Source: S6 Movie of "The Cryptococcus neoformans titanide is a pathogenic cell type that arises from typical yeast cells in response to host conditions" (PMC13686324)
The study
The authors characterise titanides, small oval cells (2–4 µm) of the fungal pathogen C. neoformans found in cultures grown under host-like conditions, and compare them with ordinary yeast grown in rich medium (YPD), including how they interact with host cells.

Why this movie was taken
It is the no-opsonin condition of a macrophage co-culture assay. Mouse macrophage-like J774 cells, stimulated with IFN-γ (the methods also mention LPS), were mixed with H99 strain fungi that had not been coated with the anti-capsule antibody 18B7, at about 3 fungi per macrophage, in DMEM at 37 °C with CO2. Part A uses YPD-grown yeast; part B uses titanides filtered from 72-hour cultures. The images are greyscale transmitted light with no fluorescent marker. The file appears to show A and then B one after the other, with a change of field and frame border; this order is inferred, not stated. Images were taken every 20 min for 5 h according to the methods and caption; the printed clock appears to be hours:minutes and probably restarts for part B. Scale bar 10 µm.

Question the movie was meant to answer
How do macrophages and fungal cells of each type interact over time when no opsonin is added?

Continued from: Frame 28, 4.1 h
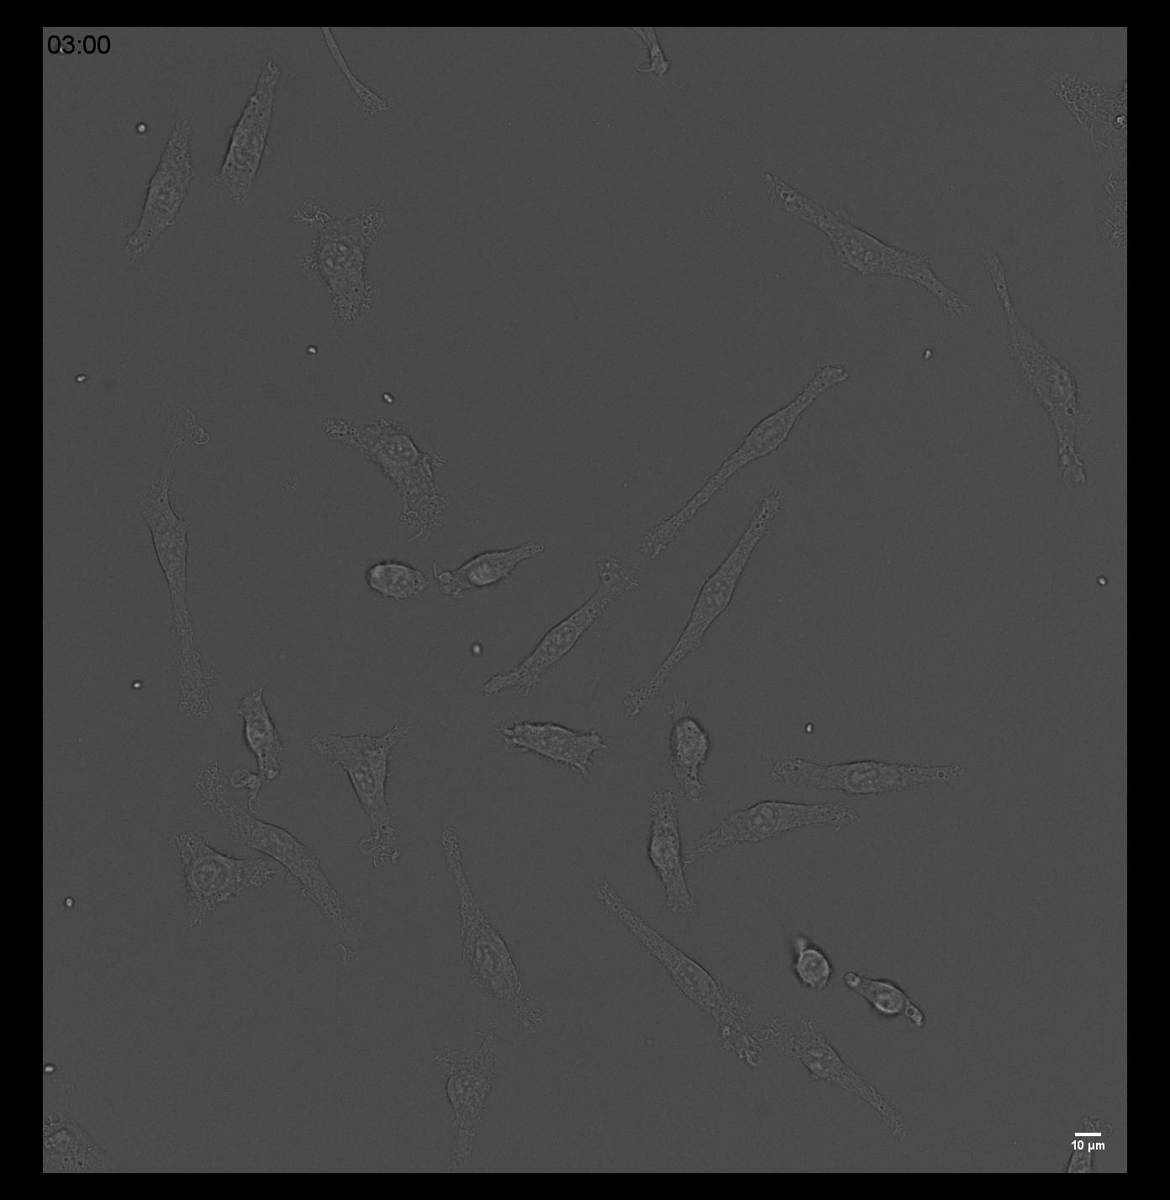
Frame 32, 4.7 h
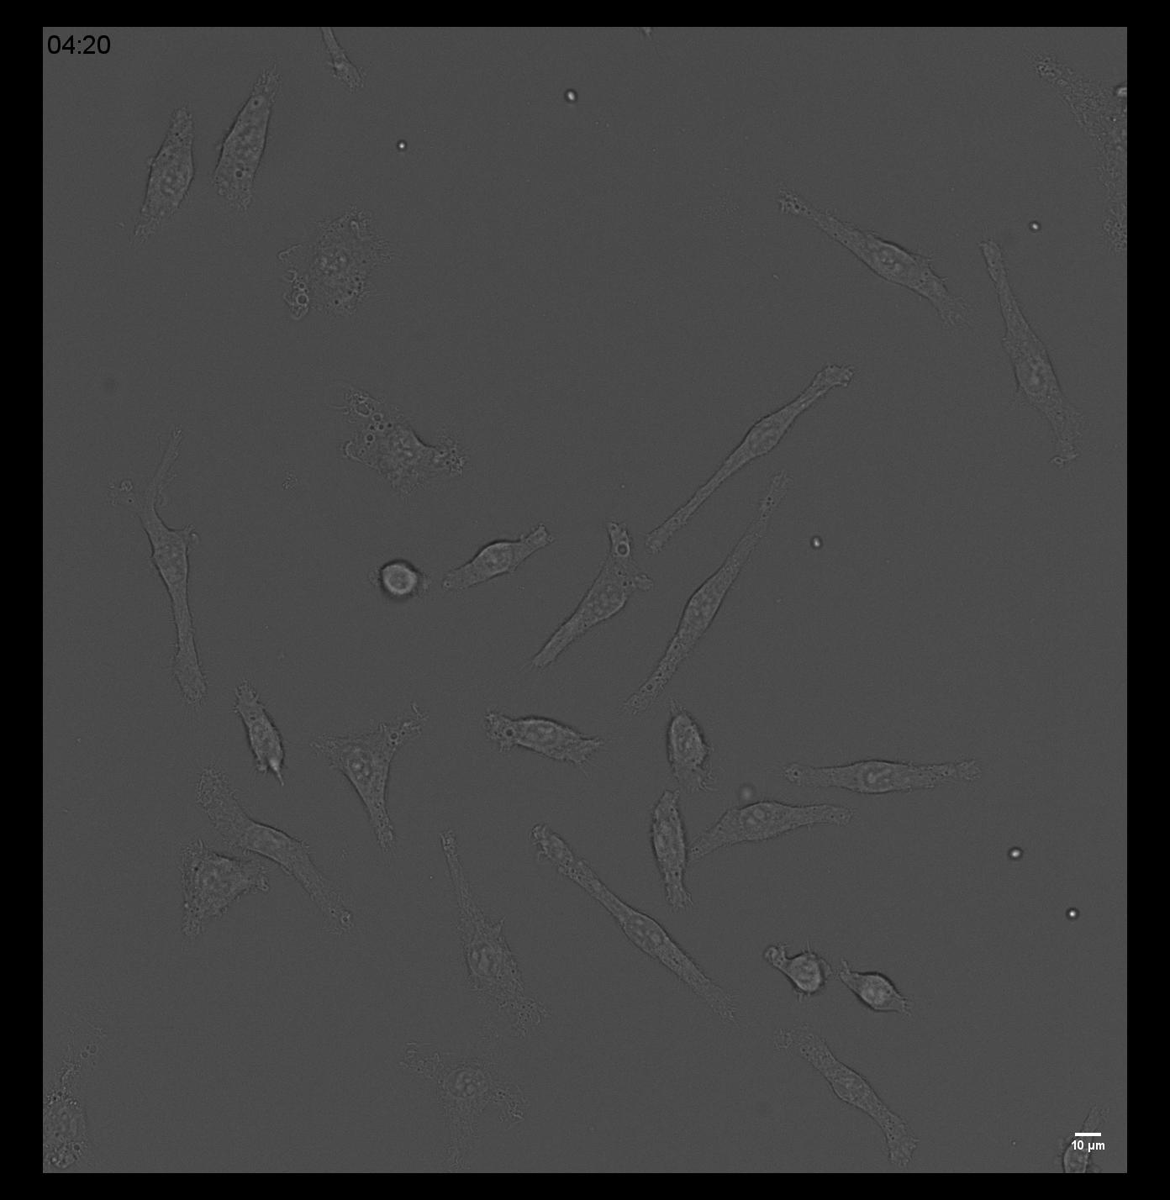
The macrophages keep sampling their surroundings, but none demonstrably captures a titanide. Free fungi stay sparse and occupy new positions in nearly every frame. One touching the lower end of the central spindle at 03:40 was gone by 04:00, and the blurred body beside a right-central macrophage at 04:20 is a new arrival, probably above the focal plane.

Renewed ruffling left loops and round vacuoles at the edges of the two spread upper-left cells and at the central spindle's upper tip. No titanide was seen docking there beforehand, so macropinocytosis is likelier than uptake.

The long lower-central spindle reversed polarity: its lower ruffle withdrew while a new one carried the opposite end about 30 µm away, probably as actin assembly switched ends. The left-central oval cell rounded into a smooth sphere, through mitotic rounding or detachment.

In the lower-right pair, the compact cell finally extended a protrusion, so it is alive; its neighbour's end swellings disappeared, favouring blebs or ruffles over fungi.

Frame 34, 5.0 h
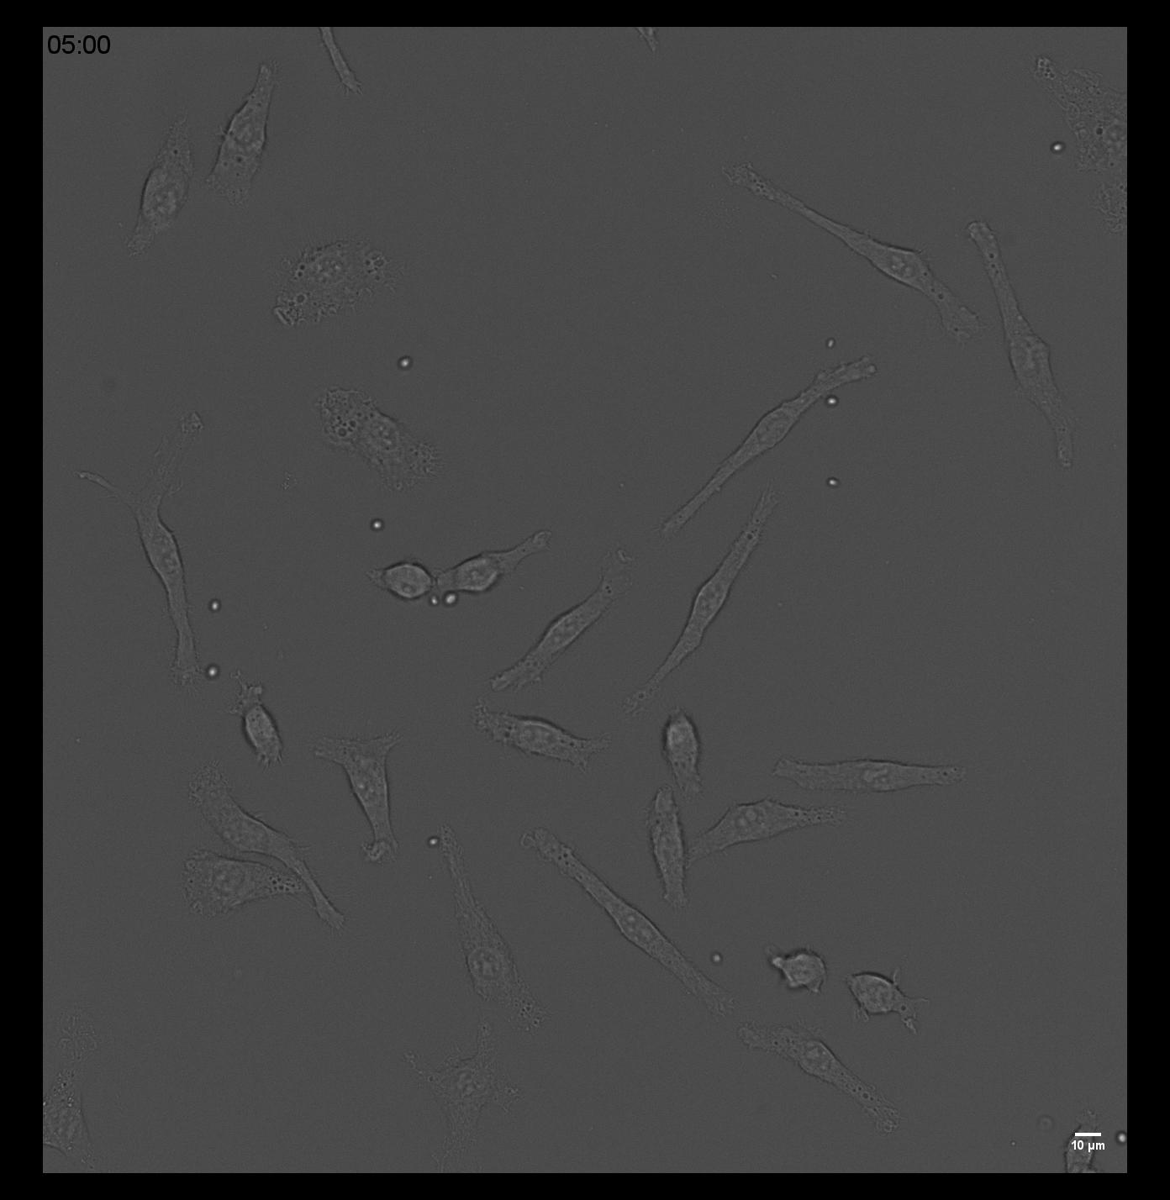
At the 5 h endpoint, the macrophages are still motile, and no titanide has demonstrably been engulfed. Contact stays brief: a titanide lying over the far-right spindle at 04:40, and another between the lower-right pair, were gone by 05:00. Those now beside the far-left cell and at the junction of two left-central cells are late arrivals, too new to test.

The smooth left-central sphere flattened and spread as a single cell, so its rounding was probably temporary loss of adhesion, not a completed division. The central spindle withdrew its looped upper tip and pushed a broad ruffle from the opposite end; the loop's disappearance favours a membrane fold or fluid vacuole over a fungus. The lower-right compact cell rounded again, then grew short spikes, so its adhesion remains unstable.

Without antibody, yeast gave one well-supported uptake and one macrophage that carried attached yeast for hours; titanides gave neither. Titanides were sparse and essentially none held its place for 20 min, so few encounters tested recognition, and this field cannot rank the two cell types.

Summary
Adherent macrophages probe their surroundings by actin-driven ruffling and crawling, but without antibody their Fc receptors lack a handle on encapsulated fungi. In the yeast culture, yeast accumulated until about 02:00, mainly by settling with some visible budding, and crowded macrophage flanks. Most contacts broke within a few 20 min frames, and the large central cluster dispersed. There were two clear exceptions. One yeast met a spread macrophage by 01:40, lost about half its rim contrast by 02:00 and stayed in that cell to 05:00 while its bud probably grew. The far-left macrophage carried raised, unenclosed yeast from about 01:00 to 05:00. Three macrophages entered division: a sphere at 03:00 gave two bodies by 03:20, a neighbour rounded at 03:40 and had separated almost completely by 05:00, and the upper-right cell furrowed at 01:00 but by 03:00 was one outline with two nuclei.

In the titanide culture, whose clock restarts, ruffling and vacuoles increased by 00:20. Free titanides were most numerous around 01:00, roughly halved between 02:00 and 02:20, and stayed sparse to 05:00, without matching inclusions in macrophages. Contacts that could be followed were brief. Macrophages stayed motile: one reversed polarity, and another rounded, then spread again without dividing.

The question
Partly answered. Uncoated yeast and titanides both mostly stayed outside macrophages, in transient contacts that look like drift and trapping more than firm binding. For yeast, engulfment did occur once: the yeast below the upper-right pair moved with its macrophage and became paler than nearly all free yeast, as ingested yeast do in the companion movie with antibody. There, most macrophages in view hold several yeast within an hour, so antibody seems to lift uptake strongly, although the fields are few. For titanides, candidates at 00:20, 01:00, 02:40 and 04:40 were each gone in the next frame. The two fungal types cannot be ranked here: there is one field each, titanides were sparse, and transmitted light has no depth.

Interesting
1. About a tenth of yeast lay where a yeast had been 20 min before, whereas titanides almost never did, and titanides thinned out after 02:00. Titanides may adhere less or stay suspended, which would limit contact with macrophages. Confidence is low: in the antibody-coated companion movie some titanides hold their place, but that is another field. Wash-off assays, settling measurements and z-stacks would test this, with an outside-only fungal stain to exclude hidden uptake.

2. The engulfed yeast's bud widened from about 2.4 to 3.2 µm over three hours, so the fungus probably kept growing inside the macrophage (moderate confidence, since focus affects size). Separately, ruffled macrophages formed titanide-sized vacuoles without visible docking, probably by macropinocytosis. A phagosome marker, an outside-only stain and fluorescent dextran would test both.

3. Division and rounding had different outcomes: apparent completion, a probable failed cytokinesis leaving two nuclei, and, in the titanide culture, re-spreading or unstable adhesion. Confidence is moderate for individual fates and very low for any fungal effect, since few cells were involved and the binucleate cell held no visible yeast. A histone reporter and membrane marker, across replicate fields with and without fungi, would separate failed division, arrest and injury.

